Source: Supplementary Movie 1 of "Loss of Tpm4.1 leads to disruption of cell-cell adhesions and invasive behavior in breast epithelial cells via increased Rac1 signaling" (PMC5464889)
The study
The authors use siRNA to deplete one or the other of two actin-binding tropomyosin isoforms made from the TPM4 gene, Tpm4.1 (high molecular weight) and Tpm4.2 (low molecular weight), in human breast cells, and examine cell-cell contacts, migration and invasion.

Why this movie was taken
It is one of a set of three comparing MCF10A cells (an untransformed human breast epithelial line) treated with scrambled siRNA, Tpm4.1 siRNA or Tpm4.2 siRNA. This one is probably the scrambled siRNA control. Cells are on laminin-coated glass, in a single panel of differential interference contrast (DIC) images; there is no fluorescent marker. Frames are 5 min apart, and the printed clock (h:min:s) runs from 0 to about 5 h 25 min. The white scale bar is unlabelled; the related figure panel uses 20 µm.

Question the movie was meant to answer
How do these cells behave towards their neighbours over time, including any cells that divide?

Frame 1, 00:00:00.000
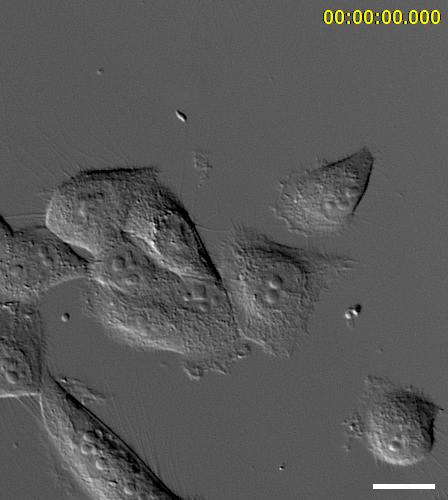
These MCF10A breast epithelial cells have formed a small, loose island on laminin, with free space around it, so each cell can either hold its neighbours or crawl away. From other work, such cells grip laminin through integrins and each other through E-cadherin junctions tied to actin. Arp2/3-driven branched actin pushes lamellipodia forward, while tropomyosin-coated filaments working with myosin II supply tension. The series asks how losing Tpm4.1 or Tpm4.2 shifts that balance; this movie is probably the scrambled-siRNA control, so both isoforms should be present.

At the start most cells are spread and in interphase, with nucleoli visible in their nuclei. The upper-left cell of the group is an exception: no nucleoli are distinct in it, so its cell-cycle stage is open. In the central group, neighbours abut along narrow, continuous borders, consistent with adhesion, although DIC cannot show junction proteins. One compact cell stands thicker than those around it, perhaps partly overlapping them or less well spread. Ragged, ruffled margins on the group's lower side and on the separate cell above right suggest active protrusion, whereas smooth, taut edges elsewhere probably carry contractile actin bundles. Fine fibres left on the substrate beside the group and the elongated cell look like retraction fibres, implying earlier movement. Two cells lie apart from the group within this field, able to join it or stay away.

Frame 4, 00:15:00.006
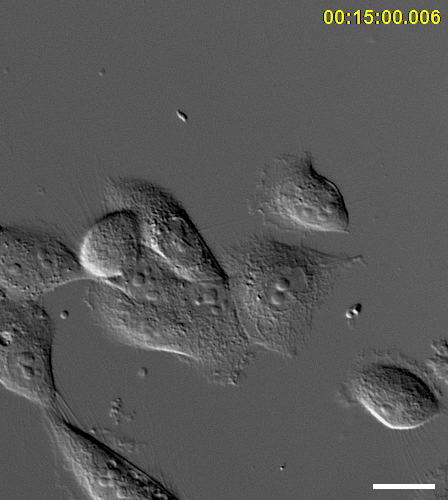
The upper-left cell of the group is giving up its spread shape and rounding, probably as it enters mitosis. Over 15 minutes its outer margin draws steadily inward, leaving fine radial retraction fibres on the laminin, while its body becomes thick and domed. In other epithelial cells, mitotic rounding combines focal-adhesion disassembly with cortical actomyosin tension and osmotic pressure. No nucleoli are distinct in it, and they were already unclear at the start, as expected if it was then close to mitosis. Chromosomes are not resolved, so simple contraction remains possible.

The rounding cell stays against its neighbours, suggesting that it keeps its contacts while losing substrate area. The adjacent thick cell extends a thin, frayed margin into some of the vacated space.

The separate cell above right moves toward its ragged front. Its trailing point holds until 10 minutes, then pulls in by 15, consistent with rear adhesions releasing under tension.

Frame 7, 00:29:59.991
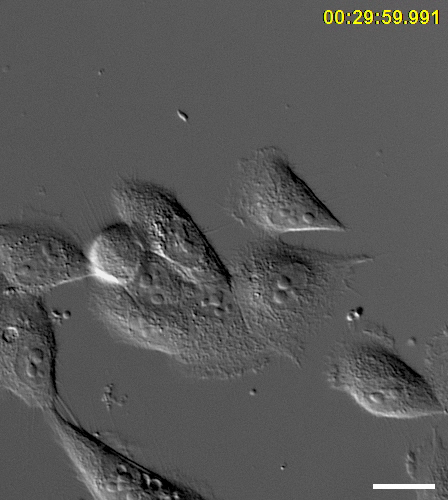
The rounding cell is probably completing mitotic rounding without leaving its neighbours. It tightens into a near-sphere, with most of the remaining inward movement over by about 25 minutes, and its retraction fibres stay on the laminin. The persistent dome makes a brief contraction less likely, though no chromosome plate is resolved. The left-hand neighbour's tip follows the shrinking edge instead of detaching, and its lower margin stays taut, consistent with junctions passing tension between the two cells.

The large central cell spreads into free space below. Its small ruffle widens into a broad, thin lamella between 20 and 25 minutes, then settles, probably by branched-actin assembly and new integrin adhesion. Its border with the right-hand neighbour remains closed, with faint double lines at 25 minutes that may be overlapping margins.

Both separate cells polarise, ragged front toward the group and pointed rear anchored. The upper one now lies almost against the group, but contact is not certain.

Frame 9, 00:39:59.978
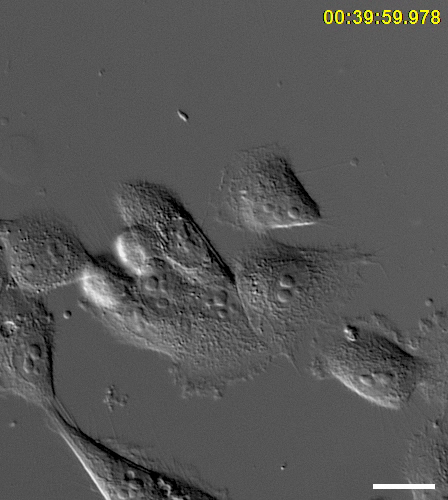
The rounded cell divides, which settles the earlier doubt: this was mitosis. It is still a single dome at 35 minutes, but by 40 minutes a deep cleft separates two smaller domes. Most furrow ingression therefore fits within about five minutes, presumably driven by a RhoA-activated actomyosin ring. DIC cannot show whether abscission is complete, and in other cells a midbody bridge usually lasts longer.

The daughters stay within the island, one beside the left-hand neighbour's tip and the other against the thick cell. The neighbour's taut edge still reaches the first daughter, suggesting that contact survives furrowing. The division axis runs roughly across the remaining retraction fibres, so neighbour contacts may have helped orient the spindle, but this is a guess.

The central cell's lamella did not stay settled; it advances again with a ragged, ruffling edge. Both separate cells shorten their pointed rears, mostly after 35 minutes, probably as adhesions there release, and the lower-right cell's front nears the group.

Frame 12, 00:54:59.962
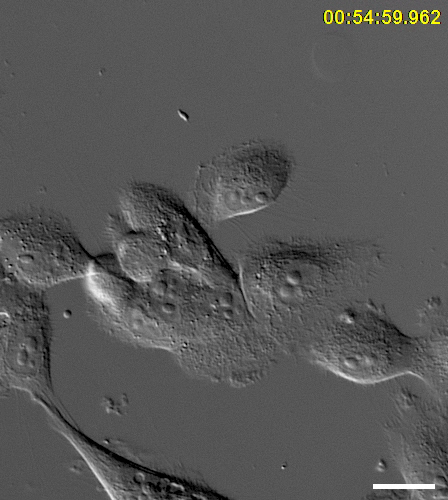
The daughters are leaving mitosis and respreading inside the island, but not in step. The one beside the thick cell is still a dome at 45 minutes, then flattens mostly from 45 to 55 minutes, and a thin, ruffled margin, probably its own, appears at the free edge. The other stays thicker along its outer side, where the left-hand neighbour's tip still meets it. Respreading presumably reflects falling cortical tension, renewed integrin adhesion and branched-actin assembly. Neither has detached, which fits junctions persisting through division, though a midbody bridge is not resolved.

The lower-right cell reaches the right-hand cell of the group. Its ragged front becomes quieter as the gap closes, consistent with contact suppressing protrusion, but a mature junction cannot be confirmed. Its rear narrows toward material at the field edge, probably another cell.

The upper cell's pointed rear collapses into a rounded one, leaving retraction fibres, as it shifts toward the thick cell. The central lamella partly withdraws, its ruffling moving toward the right-hand neighbour.

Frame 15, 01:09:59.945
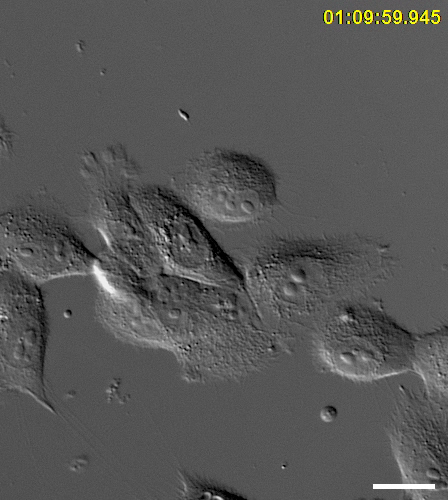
The daughter beside the thick cell now moves from respreading to active protrusion. Its dome flattens by about 60 minutes, and it then sends a ruffled, fan-like lamella past the thick cell into free space, fastest after 60 minutes. Regained integrin grip and Arp2/3-driven actin assembly probably drive this. Its sister also lies lower, but keeps a thick outer edge where the left-hand neighbour's tip still meets it. That anchorage may restrain its spreading, and both remain in the island.

Not all contacts last. Below the left-hand neighbour, the elongated cell's long process stays linked to the adjacent cell until 65 minutes, then is gone by 70. It leaves fine fibres, a tapered point on that cell and a spiky margin on its own withdrawn body. Such abrupt recoil suggests a tensed attachment gave way, though DIC cannot show whether cadherin junctions or substrate adhesions failed.

The upper cell continues toward the thick cell as its rear advances. The lower-right cell's rear now clearly meets another cell at the field edge.

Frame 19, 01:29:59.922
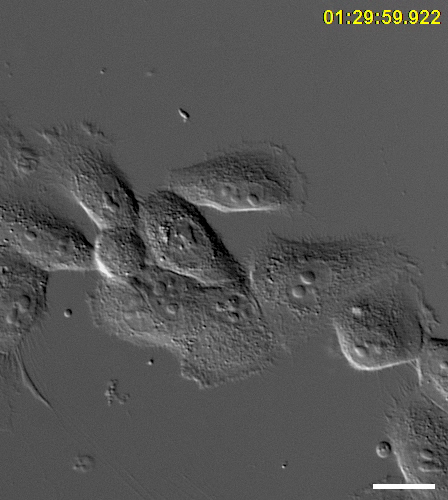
The daughters are becoming different in shape: one migrates outward while its sister is held compact among neighbours. The outer daughter advances its ruffled lamella and shifts its body after it, opening a notch against the thick cell from the free edge inward. Fine threads span this notch at 85 minutes, suggesting adhesions peeling under tension. The sister, flattening earlier, draws into a small dome by 80 minutes and stays so, wedged between its sibling, the left-hand neighbour's tip and the thick cell. Crowding and cortical tension probably explain this, since a second mitosis so soon is implausible. A border now separates the daughters, but abscission remains unresolved.

Both cells that approached the group reverse polarity. The upper one tapers toward the thick cell and spreads a broad lamella on its opposite side, mostly after 75 minutes. The lower-right one withdraws its leading margin into a smooth, taut edge and ruffles along its far side by 85 minutes. This resembles contact inhibition of locomotion, probably with Rac-driven protrusion moving away from contacts, although the upper cell's contact is uncertain.

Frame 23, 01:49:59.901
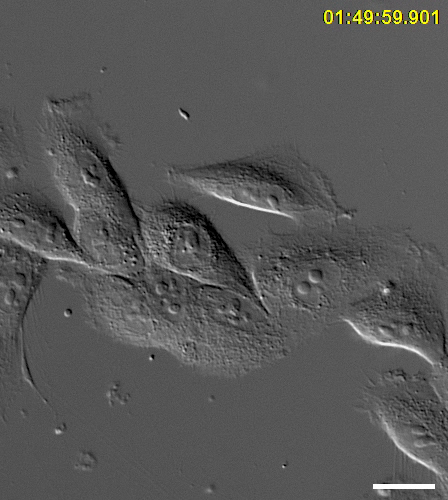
The compact sister now respreads, so its crowding was temporary rather than a lasting difference between the daughters. Its dome lowers from 95 minutes and is nearly flat by 105, with a nucleus now discernible. Meanwhile its free edge merges with the left-hand neighbour's taut lower margin, and by 105 to 110 minutes one almost straight line runs from that neighbour toward the thick cell's border. This suggests tension shared across cells, perhaps by contractile actin bundles coupled through junctions, though a neighbour's overlapping tip could look similar. The outer daughter elongates outward behind a narrower ruffled front, still joined to its sister.

The central lamella loses its ragged projection and merges into a smoother margin with the right-hand neighbour, consistent with protrusion quieting as the sheet closes. The lower-right cell's taut edge retracts steadily and turns concave but stays pinned at both contacts, while the cell below ruffles toward it.

The thick cell's top withdraws from the upper cell's tail, leaving fibres and a clear gap; any contact there was not retained. The upper cell's front now approaches the right-hand cell.

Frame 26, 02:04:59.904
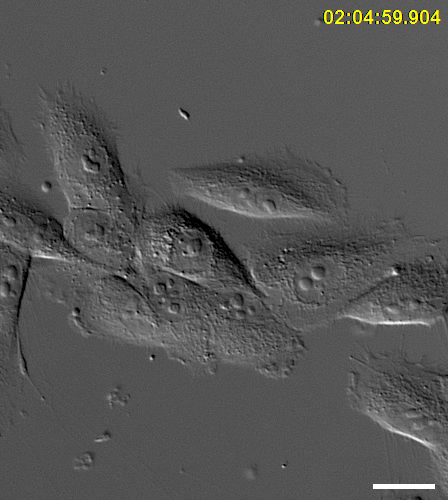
The lower-right cell pulls away from the cell below, which keeps protruding toward it. Its concave edge rises and straightens, and the visible link between the two narrows until 2:00 and is lost by 2:05, leaving fine fibres across the gap. Sustained actomyosin contraction probably overcame that attachment, though contact beyond the field cannot be excluded. Its border with the right-hand cell becomes sharper and straighter, consistent with a retained, loaded junction. The lower cell replaces ruffles with spikes by 2:00, then fills in a thin lamella, while its rear edge advances over retraction fibres.

The central lamella's quieting was temporary: it ruffles again after 1:55 and forms a lobe beside the right-hand neighbour, though their border stays closed.

The compact sister now begins to protrude too. A very thin lamella, probably hers because it carries the same small granules, spreads about 10 µm onto free laminin beyond the left-hand neighbour's lower edge, while the taut line there fades and shortens. Branched actin is probably advancing on this side as local tension falls. A clear border separates the flat daughters. The outer daughter's narrow front becomes a spiky fan. The upper cell's pointed front withdraws; its contact with the right-hand cell remains uncertain.

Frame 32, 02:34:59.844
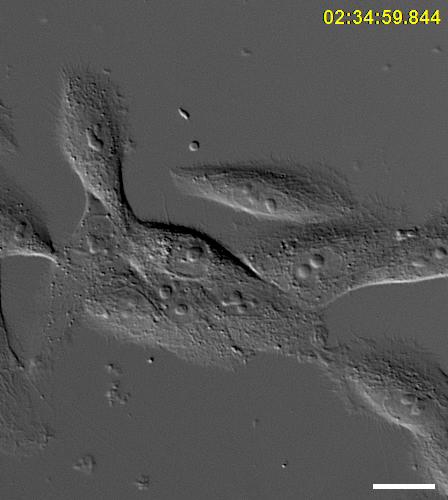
The island gains one contact while another stretches, so its cells are still rearranging. The lower cell turns its spiky front toward the central cell, whose ruffled lobe advances to meet it mostly after 2:20. By 2:30 to 2:35 their margins touch, with a narrow bridge between them, probably through opposed branched-actin protrusions; a mature junction cannot be confirmed. Above them, the lower-right cell's taut edge joins that of the right-hand cell in one smooth arc as their sharp border fades, suggesting they flatten or overlap and share tension.

The compact sister goes on spreading her thin, granule-bearing lamella away from the island, at least 8 µm farther by 2:20, and it becomes a fringed strip beside the central cell. The left-hand neighbour's tip draws back slightly along her flank but stays attached at a point, so that contact narrows without failing.

The outer daughter advances until about 2:15, then its front withdraws and its body narrows. A small gap opens beside its sister, spanned by a fine thread, while its other flank and the thick cell form one concave edge, consistent with contractile actin spanning a retained contact.

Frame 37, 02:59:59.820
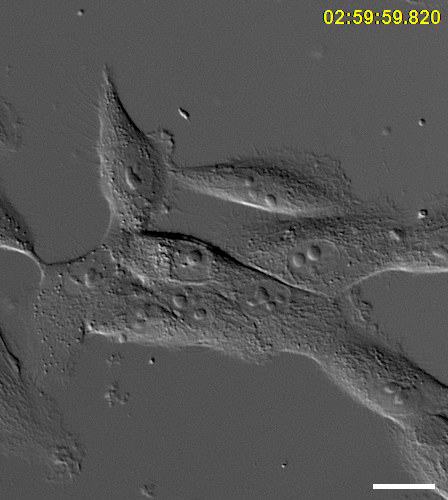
The outer daughter turns back toward its neighbours. Its former front shrinks to a point by 2:50, leaving retraction fibres, while ruffles arise on the flank facing the upper cell from 2:45. By 2:55 to 3:00 this new lamella reaches the upper cell's tail, and ruffles persist beside the touching point. Rac-driven branched actin has probably moved to this flank as contractility dismantles the old front; contact is visible, but a junction is not proven.

The compact sister spreads farther as a thin, granular sheet, and the gap between the daughters closes. Its upper margin becomes a concave arc from the outer daughter to the left-hand neighbour's tip, which still holds its corner, suggesting tension between retained attachments.

The narrow bridge between the central and lower cells widens, mostly by 2:50, and their lower edge becomes one smooth curve. This contact is therefore being reinforced, probably by adhesion and contractile actin along the shared margin.

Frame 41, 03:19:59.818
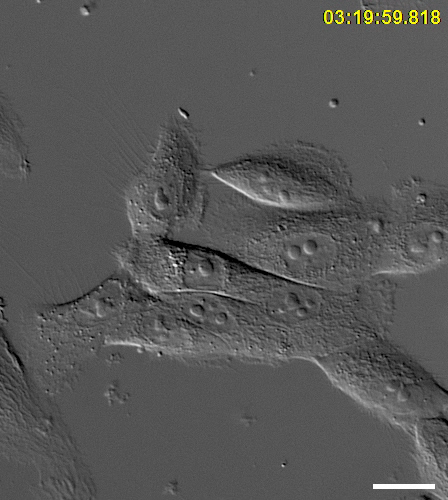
The left-hand neighbour's contact finally fails, and the daughters recoil. Its tip still joins the compact sister at 3:10 but is gone by 3:15, leaving fibres along the sister's exposed margin. In the same five minutes the outer daughter's pointed old front collapses, leaving parallel retraction fibres, and the sister and thick cell shift toward the island. The shared timing suggests released tension, although which attachment failed first is unresolved and substrate adhesions may have failed too.

A pocket of bare laminin between the outer daughter, the thick cell and the upper cell now closes from both sides. The right-hand cell sends a thin lamella into it while the daughter ruffles to meet it; the free strip between them narrows from roughly 9 µm at 3:10 to 6 µm at 3:15 and is gone by 3:20. Opposed branched-actin protrusions probably bring these two cells together, though no junction is proven. The upper cell's tail draws in with a taut lower edge and joins the daughter only by a thin link. A small ruffled margin, probably the thick cell's, emerges between the daughters.

On the far side, the central cell's ruffled lamella fills the notch between the right-hand and lower cells, while the lower-right cell moves inward, so the island compacts there.

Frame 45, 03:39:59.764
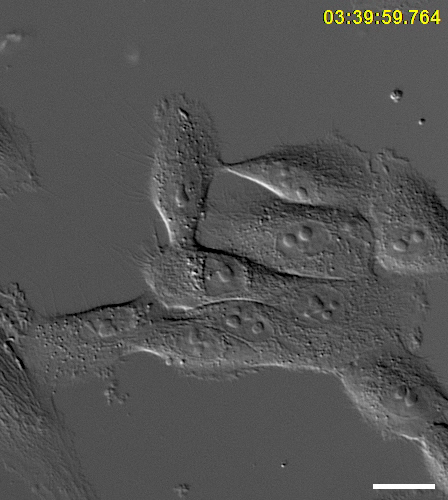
The outer daughter repolarises again, turning its protrusive activity outward while still held at its rear. The ruffles it had sent into the pocket above the thick cell fade by about 3:25, as the right-hand cell's thin lamella comes to lie along that flank. By 3:35 to 3:40 a sharp, nearly straight border separates the two cells, so the daughter has gained a neighbour here, and contact probably quiets protrusion on this side. Its pointed end meanwhile broadens into a rounded, ruffled lamella, probably driven by Arp2/3, and its rear narrows between this border and a smooth, concave free edge that suggests contractile actin.

Above, its flank meets the upper cell's tail directly from about 3:30; a mature junction remains unproven.

The island keeps compacting. Nuclei of the thick and central cells shift inward by roughly 6–12 µm, and the thick cell's small margin between the daughters retracts, leaving fibres. Opposite them, the lower-right cell moves in and forms a sharp border with the right-hand cell, then by 3:40 abuts the upper cell, closing their notch.

The sister is stretched into a strap behind a taut arc. A ruffled cell at the field edge nears its far end, perhaps touching it.

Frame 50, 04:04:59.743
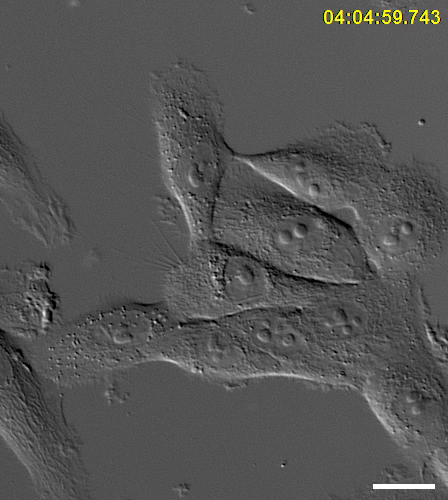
The island is drifting and shearing as a loosely coupled sheet rather than simply compacting. Nuclei of the thick and central cells shift roughly 7–11 µm away from the sister's end, while the right-hand cell's nucleus barely moves, so neighbours slide along a border that stays closed. The arched border between the thick and central cells pulls nearly straight by about 3:50, consistent with tension along it, and the thick cell's fringed free edge withdraws, leaving long retraction fibres.

The sister's far end also withdraws, mostly by 3:55. Its taut concave margin turns convex, probably because an attachment there released. Two outlying cells advance toward the vacated area; renewed contact is unproven.

The outer daughter extends a thin lamella about 10 µm outward and its nucleus follows, yet its narrowed rear stays attached, bordered by the right-hand cell. Its contact with the upper cell's tail broadens into a smooth concave region, which shows a shared, tensed edge but not how strong the adhesion is. By 4:05 a small ruffled patch appears on the free side of the daughter's rear, and which cell makes it is not yet clear. The upper and lower-right cells spread outward together, while the right-hand cell's rounded corner straightens obliquely against them.

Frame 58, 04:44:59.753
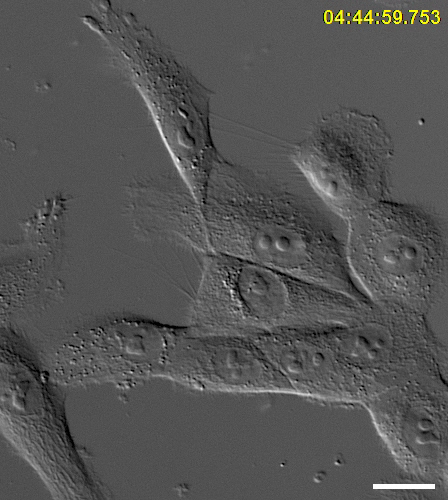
The outer daughter's tether to the upper cell fails as the two cells pull apart. That contact stretches, still holding at 4:30, but by 4:40 the tail has recoiled, leaving fibres across the gap. The upper cell draws into a domed body with a fan-like front, as expected when sustained actomyosin tension overcomes its rear attachments.

Meanwhile the outer daughter advances about 30 µm at its front and its nucleus follows by roughly 12 µm. Its broad lamella narrows to a ruffled tip, yet its thinned rear stays attached to the island.

The right-hand cell flattens before the break, its sharp border with the upper cell fading from about 4:20, probably as they overlap, so it covers part of the ground vacated. The small patch beyond the daughter's rear widens steadily into a thin lamella whose lower edge runs on toward this cell's border, so it is probably the right-hand cell's, passing beneath the daughter. Its nucleus begins to move the same way, by about 6 µm.

The sister and the central cells shift the other way, the central nuclei by 11–13 µm, and the strap's arched edge straightens, consistent with shared tension. The elongated outlying cell reaches the sister's far end, though adhesion is unproven.

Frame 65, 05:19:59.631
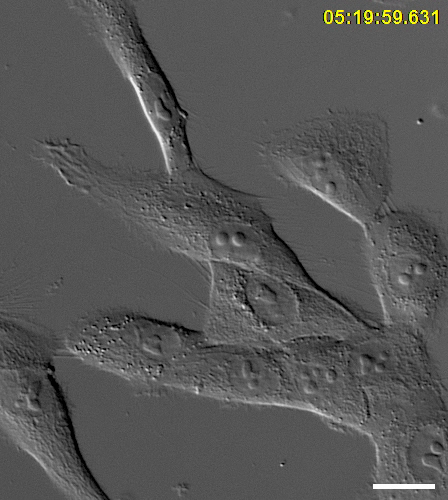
The right-hand cell now follows the outer daughter off the island, which confirms that the lamella beneath the daughter's rear was its own. Its front advances nearly 30 µm into a narrow, ruffled tip and its nucleus follows by about 14 µm, presumably with Rac/Arp2/3-driven protrusion in front and myosin II contraction behind. Its trailing edge peels from the lower-right cell, mostly between 5:00 and 5:10, leaving fibres across a widening gap and a pinned contact at the lower corner. Its border with the thick cell stays closed while the two slide.

The daughter's rear recoils from the thick cell by 4:50, but keeps the contact with the right-hand cell that it already had, with smooth concave edges there. It has lost one anchor and kept the other rather than escaped.

The upper cell flattens from its dome and fans out again, still touching the lower-right cell.

The sister's far end withdraws from the elongated cell after 5:10, leaving fine threads, so that contact did not mature. The ruffled outlying cell also collapses its lamella between 5:00 and 5:10.

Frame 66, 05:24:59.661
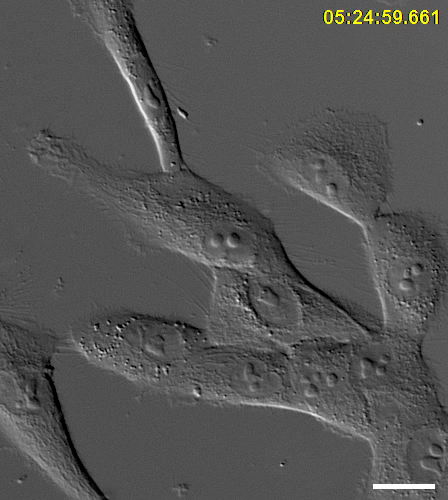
The outer daughter keeps pulling outward, but at the end of the movie it is still tethered to the right-hand cell. Its nucleus moves about 5 µm in these five minutes, its rear thins, and the long, fringed shoulder it held along the right-hand cell is gone, leaving a narrow neck. Its trailing flank also draws off the laminin there, leaving fine retraction fibres, and uncovers a fixed particle that it had earlier crawled over. The narrowing suggests myosin II tension in the rear while the attachment to its neighbour holds.

The right-hand cell follows more slowly. Its nucleus moves about 2 µm, its tip ruffles into a rounded lobe, and its trailing point slips several micrometres from the lower-right cell's corner, so that pinned contact is yielding. Its border with the thick cell stays closed.

Across the movie, one cell divided within the island and its daughters respread, while contacts formed, slid and broke repeatedly. The cells are cohesive but only loosely coupled.

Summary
These MCF10A cells form a loose sheet in which actin-driven protrusion and contractile tension compete with grip on laminin and on neighbours. DIC shows only the outcome; the molecular roles come from other work. One cell rounded over 0:00–0:30, still touching its neighbours, and cleaved between 0:35 and 0:40. Its daughters respread inside the island, one by about 1:00 and the other by 1:45–1:50, after a compact phase; this sister then spread a thin lamella of its own from 1:50. Two cells that approached the group turned their protrusions away at 1:15–1:30, resembling contact inhibition of locomotion. Afterwards contacts kept turning over: the central and lower cells met by 2:35 and their contact widened by 3:00, while the left-hand neighbour and compact sister separated at 3:10–3:15. The right-hand cell and outer daughter met by 3:20 and shared a sharp border by 3:40. The thick cell's later borders with the central and right-hand cells stayed closed as these neighbours slid past. The outer daughter lost the upper cell at 4:30–4:40 and the thick cell by 4:50, then moved outward still attached to the right-hand cell, which followed it to 5:25.

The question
The movie answers the descriptive question clearly. The cells cohere but exchange neighbours often, and the dividing cell stays in the island through rounding and furrowing (0:15–0:40). Its daughters respread among neighbours (0:45–1:50) without lasting separation from the group; the outer one is still tethered at 5:25. Contact formation is shown at 2:20–3:00 and 3:10–3:40, and failure at 1:05–1:10, 3:10–3:15 and 4:30–4:40.

It answers only partly for dividing cells in general, because one division is seen and abscission is not resolved. The supplement lists Movie 1 as the scrambled control; that this file is Movie 1 is very likely. In the Tpm4.1-siRNA movie cells are more scattered, and two divide largely apart from neighbours, their daughters partly lifting out of focus before respreading. In the Tpm4.2-siRNA movie a pair in late division at 0:00 flattens inside a packed sheet by about 0:35. With one field each, these differences cannot be assigned to the isoforms.

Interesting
The daughters behaved differently: the outer one roamed while its sister stayed among neighbours (from 1:10). Inherited neighbour contacts might set motility. Confidence is high for the difference but low for the cause, from one pair. Tracking many pairs with labelled E-cadherin, then cutting one contact by laser, would test it.

Around 3:10–3:15 the left-hand contact broke as the outer daughter's old front collapsed and the sister and thick cell shifted. Tension may pass through several cells. Confidence is moderate, since 5-minute frames hide the order. Faster imaging with traction-force microscopy, laser cutting and myosin II inhibition would test it.

What my notes called the central cell contains three nuclei. A border line sets one apart for much of the movie (about 1:30 to 5:25), so it belongs to a separate or overlapping cell. The other two stay roughly 19–26 µm apart with no clear border between them (0:00, 2:15, 5:25). This could be a binucleate cell, perhaps from failed cytokinesis, or flat overlapping cells. Confidence is low; membrane and DNA labels would decide.

